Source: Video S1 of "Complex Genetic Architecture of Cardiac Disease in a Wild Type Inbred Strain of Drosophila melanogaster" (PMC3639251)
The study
The authors compare the adult hearts of a highly inbred line derived from a wild population with those of a laboratory wild-type strain, yw. They film hearts and use crosses and genome mapping to study the inheritance of two measures: the regularity of the beat and the diameter of the heart tube.

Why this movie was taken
It is the laboratory wild-type (yw) reference, at 1 week of age. The methods say females were used, with head, thorax and internal abdominal organs removed and the exposed heart kept in oxygenated artificial hemolymph at room temperature (21–22°C). Filming was with a high-speed camera and a 10× lens. The image is a single greyscale panel; no fluorescent marker is described. The movie is described as 30 s long; recordings were made at 100–130 frames per second, but this file has fewer frames and many repeats. No clock or scale bar is given.

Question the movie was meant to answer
How does the heart of a 1-week-old yw fly move over time, in its rhythm and in the change of tube width?

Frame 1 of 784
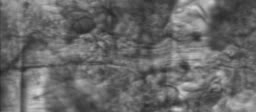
The adult fly heart, a muscular tube one cell layer thick, runs along the dorsal midline of the opened abdomen and crosses the field lengthwise here. Its paired cardiomyocytes enclose a single lumen, and in other studies their transverse myofibrils squeeze the tube while a ventral layer of longitudinal muscle runs beneath it. The fine parallel lines along the tube probably belong to that layer. The dark oval body beside it is probably a pericardial nephrocyte, and the lumpy surrounding tissue probably fat body and other cells on the body wall.

The beat is myogenic: calcium entering through voltage-gated channels triggers release from the sarcoplasmic reticulum and shortens the myofibrils, then calcium reuptake and potassium currents let the wall relax. With the head and thorax removed, the heart has lost central nervous input, so the rhythm should reflect mainly the cardiomyocytes' own pacemaking. The movie tests how regular that rhythm is, and how far the tube narrows, in a young laboratory wild-type female.

In this unlabelled image, a long dark line probably marks one wall, while the opposite wall is hard to follow through overlying tissue. One frame cannot tell whether the heart is relaxed or contracted; the wall's movement will have to show that.

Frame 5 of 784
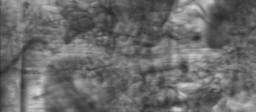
The heart wall has probably just relaxed: within about 80 ms the tissue flanking the tube moved apart, and it then nearly held still, as expected of a tube reaching diastole. The granular cells on the nephrocyte side shifted outward, the long dark line moved outward on the opposite side, and the band of fine lengthwise fibres between them looks broader. Frame 1 was therefore probably at or near contraction.

Underneath, the cardiomyocytes were probably clearing calcium from the cytosol, letting crossbridges detach. In other work on fly hearts, elastic recoil and the pull of suspending muscles help reopen the tube.

The dark line faded as it moved but stays traceable farther out at the end away from the dark mass, where a fainter line on the nephrocyte side moved outward too. That opposite movement is what two walls of a widening tube would do, so the dark line is probably a wall edge that looks sharper when contracted; a change of focal depth could add to the fading. A full cycle is needed to confirm the phase and judge the rhythm.

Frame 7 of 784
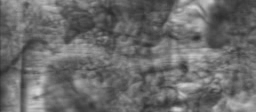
The heart stays at rest over these roughly 80 ms, probably in diastole. The granular cells beside the tube, the nephrocyte and the band of lengthwise fibres keep their positions. The only differences are slight changes in fine texture, too small to count as wall movement. This supports the earlier reading that the tube had finished widening by frame 5, although some of the stillness could come from repeated frames in this file.

A pause like this fits cardiomyocytes with low cytosolic calcium and few attached crossbridges, while the suspending muscles and elastic matrix probably hold the tube open. In an intact fly the lumen would refill with hemolymph through the ostia at this stage. The membrane is probably drifting slowly toward the threshold for the next beat, but nothing here shows it. The length of this pause, compared from beat to beat, will be a main measure of how regular the rhythm is.

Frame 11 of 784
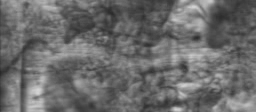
The heart is still resting, probably in diastole. Over about another 150 ms the granular cells, the nephrocyte and the lengthwise fibres keep their places on both sides of the tube, with no sign of the wall drawing inward. Together with the earlier stillness, the rest has now lasted roughly 230 ms, which makes a true pause between beats more likely than an effect of repeated frames alone, though the repeats blur its exact length.

A pause this long is not unusual: in other semi-intact fly heart recordings, diastole commonly lasts several hundred milliseconds in young flies. The cardiomyocytes probably hold their cytosolic calcium low while the sarcoplasmic reticulum is refilled and calcium channels recover from inactivation, so the next beat can be full. The wall's stillness also gives no hint of partial or uncoordinated contraction in this stretch of tube.

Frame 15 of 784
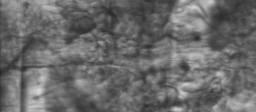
The heart contracts again, ending the pause: granular cells beside the tube move inward, the band of lengthwise fibres between the flanks narrows, and the long dark line returns much as in frame 1. This supports reading frame 1 as contracted and the line as a wall edge that sharpens in systole, though a focus shift as the tube lifts could add to it.

Within about 80 ms of rest, tissue toward the large dark mass was already fully contracted while the opposite stretch, where the line later forms, was nearly unchanged. By frame 15 the opposite stretch has caught up and the dark-mass end is just beginning to let go. Contraction therefore seems to travel along the tube, probably as depolarisation passes between cardiomyocytes through gap junctions, opening calcium channels and triggering sarcoplasmic reticulum release. Uneven visibility of the wall could mimic the order in one beat, and repeated frames limit its timing.

The two contracted states lie roughly 0.5 s apart, suggesting about two beats per second, but one interval says nothing about regularity.

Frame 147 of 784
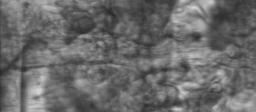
The heart keeps the same working cycle after about 5 s: each contraction is brief and a long diastole follows. In the latest beat the granular cells swing outward and the lengthwise fibres broaden within about 80 ms, then hold nearly still for some 300 ms before the flank tissue is pulled in again to almost its earlier systolic position. Calcium release and reuptake are probably as complete as before, with no visible loss of stroke.

This contraction again starts toward the dark mass: about 80 ms before frame 147 that end was already well into its contraction while the opposite stretch still lay at rest, and by frame 147 both are fully drawn in. In frame 15, by contrast, the dark-mass end had begun to release while the opposite stretch was at its peak, so that frame was later in systole. Both moments fit a wave starting toward the dark mass, with relaxation following in the same order.

Nine periods fit between frames 15 and 147, averaging about 0.56 s with no skipped beat or long pause, as a steady pacemaker would give.

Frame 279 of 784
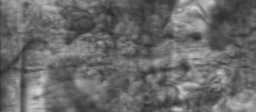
The heart is entering another systole at about 10.7 s, and the contraction again leads from the end toward the dark mass. Tissue there already sits much as it does in the full contraction of frame 147, while the opposite stretch is only partly drawn in and its long dark line has not fully re-formed. This is the reverse of frame 15, where the dark-mass end had begun to relax first, so both states fit depolarisation, and then recovery, passing along the tube, probably through gap junctions between cardiomyocytes.

In the beat before, the granular cells reached almost the same inward position as 5 s earlier, returned outward mostly within 80 ms, then stayed nearly still for about 350 ms. Calcium release and reuptake therefore probably remain as complete as before, without visible fatigue or a lingering contracture. Nine periods separate this contraction from frame 147, each between about 0.5 and 0.6 s and averaging 0.56 s, so the pacemaker has held its pace through the beats between.

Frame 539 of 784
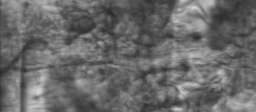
The heart is in fuller systole at about 20.6 s, still making the same stroke after roughly 10 s of beating. The granular cells are almost as far inward as in frame 279, while the opposite flank is drawn in slightly farther and its dark line is complete. That supports reading frame 279 as an unfinished contraction. The cardiomyocytes probably still release and clear calcium fully, with ATP supplied by mitochondria in the oxygenated hemolymph, since neither weakening nor a lingering contracture shows.

This beat also starts toward the dark mass. About 80 ms before frame 539 the tissue there had begun to move inward while the granular cells and the far flank still lay at rest; all then contracted in the next step, with the far flank still slightly short of its peak. The granular cells also shifted lengthwise, away from the dark mass, but tissue along the opposite wall and near the dark mass moved slightly toward it. The heart is therefore not simply pulled one way along its length; uneven shortening, the longitudinal fibres or a slight roll of the tube could produce this.

Eighteen periods since frame 279, averaging about 0.55 s, include no skipped beat or long pause, so rhythm and stroke both repeat.

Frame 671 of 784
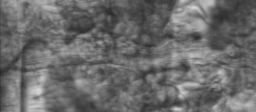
The heart completes another whole beat at about 25.6 s with the same stroke, so the cardiomyocytes' pacemaking and calcium cycling have probably changed little over the recording. The granular cells and the dark line return close to their positions at frame 539, and the two contracted states of this beat lie roughly 0.54 s apart. The nine periods since frame 539 average about 0.56 s without a skipped beat, which fits a regular rhythm, though repeated frames blur the timing of each one.

Relaxation again passes along the tube. As it begins, the tissue toward the dark mass already looks nearly diastolic while the granular cells and the opposite flank are only partly released, and the rest follows within another 80 ms. Calcium is probably cleared in the order in which the cells were excited. Diastole then holds for at least 200 ms before the tissue toward the dark mass stirs slightly, and at frame 671 that end is fully contracted while the far flank is still on its way in, so this contraction leads from the same end. Hearts of intact flies periodically reverse the direction of their beat (PMC5362267), but no reversal is evident here.

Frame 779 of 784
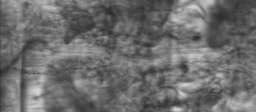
The heart ends the recording in diastole, having just completed one more full beat at about 29.5 s. The difference from frame 671 is therefore one of phase, not a lasting widening. The granular cells start at rest, are pulled inward as the dark line re-forms, and return to their earlier resting place. Most of the release is done within about 115 ms, followed by a small further settling and then stillness. The cardiomyocytes are thus probably still clearing calcium fully, letting crossbridges detach.

In this last beat the dark-mass end is fully contracted while the far flank is only partly drawn in; about 80 ms later the far flank is at its peak and the dark-mass end is already letting go, as in frame 15. Contraction and relaxation therefore still travel the same way along the tube.

Seven periods since frame 671 average about 0.55 s, so the heart beats about 1.8 times per second, with brief systole, long diastole and a repeatable stroke. At the end away from the dark mass, two lines that are probably the walls approach each other by roughly a quarter of the resting width at each contraction; without a scale, the width in micrometres stays unknown.

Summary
The fly heart is a tube of paired cardiomyocytes that excites itself; with the head and thorax removed, its rhythm probably reflects the heart's own pacemaking. Calcium entry and sarcoplasmic reticulum release probably drive each contraction, and reuptake lets the wall relax. None of this is labelled here.

The heart starts near systole (frame 1), relaxes within about 80 ms, and rests until the next contraction at about 0.5 s (frame 15). The same cycle repeats to the end: 54 contractions in 30 s, about 1.8 per second, slightly slower than my early estimate. At any one place systole lasts about 0.14 s at half its depth, and the wall then rests for some 300 ms or more. There is no skipped beat, long pause, sustained contracture or progressive weakening. In every complete beat, contraction and then relaxation start at the end toward the dark mass. The heart ends in diastole (frame 779).

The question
The movie answers the rhythm part clearly and the diameter part approximately. This 1-week-old yw heart beats regularly throughout, with a mean period of 0.56 s and individual periods of roughly 0.5–0.6 s. Their spread is at most about 5% of the period, and part of it is timing error, since only about seven distinct pictures about 80 ms apart cover each beat. In other semi-intact preparations, young wild-type hearts also beat regularly at 1–3 per second (PMC5459509).

The tube narrows in systole and widens again in diastole: compare frames 1, 147 and 539 with frames 7 and 779. At the end away from the dark mass, the long dark line and a fainter line on the nephrocyte side move toward each other, and are probably the two walls. Their separation falls by about 24%, usually 20–26% from beat to beat, without trend. Brief peaks may be missed between pictures, the second wall is faint, and no scale is given, so this is a rough fractional shortening at one place and not a diameter.

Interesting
Contraction travels from the dark-mass end. In frames 279 and 671 that end is contracted first; in frame 15 it is already releasing while the far end is at its peak. The far end lags by roughly 60 ms at onset and 40 ms at release, always in the same order. This could mean one dominant pacemaker with gap-junction conduction. Intact flies periodically reverse their heartbeat (PMC5362267), so the lack of reversal here may reflect lost neural input. I am confident of the order, and less so of its cause. Calcium imaging along the whole tube, with its anterior and posterior ends marked, would test it, as would innexin knockdown.

The granular cells beside the tube also move lengthwise during systole, away from the dark mass (frame 539), while tissue along the opposite wall moves slightly toward it. Uneven shortening, longitudinal fibres or a roll of the tube could cause this. Confidence is low to moderate, since tilt or focus could mimic it. Tracking labelled myofibrils in both muscle layers would separate these.

The two walls seem to move unequally: the long dark line travels nearly twice as far inward as the line on the nephrocyte side. Firmer attachment on that side, or a tilted view, could explain it. Confidence is low; filming both walls with labelled suspending muscles would test it. A darker wall trace around frames 205–240 is probably optical, because systole is not consistently longer there.

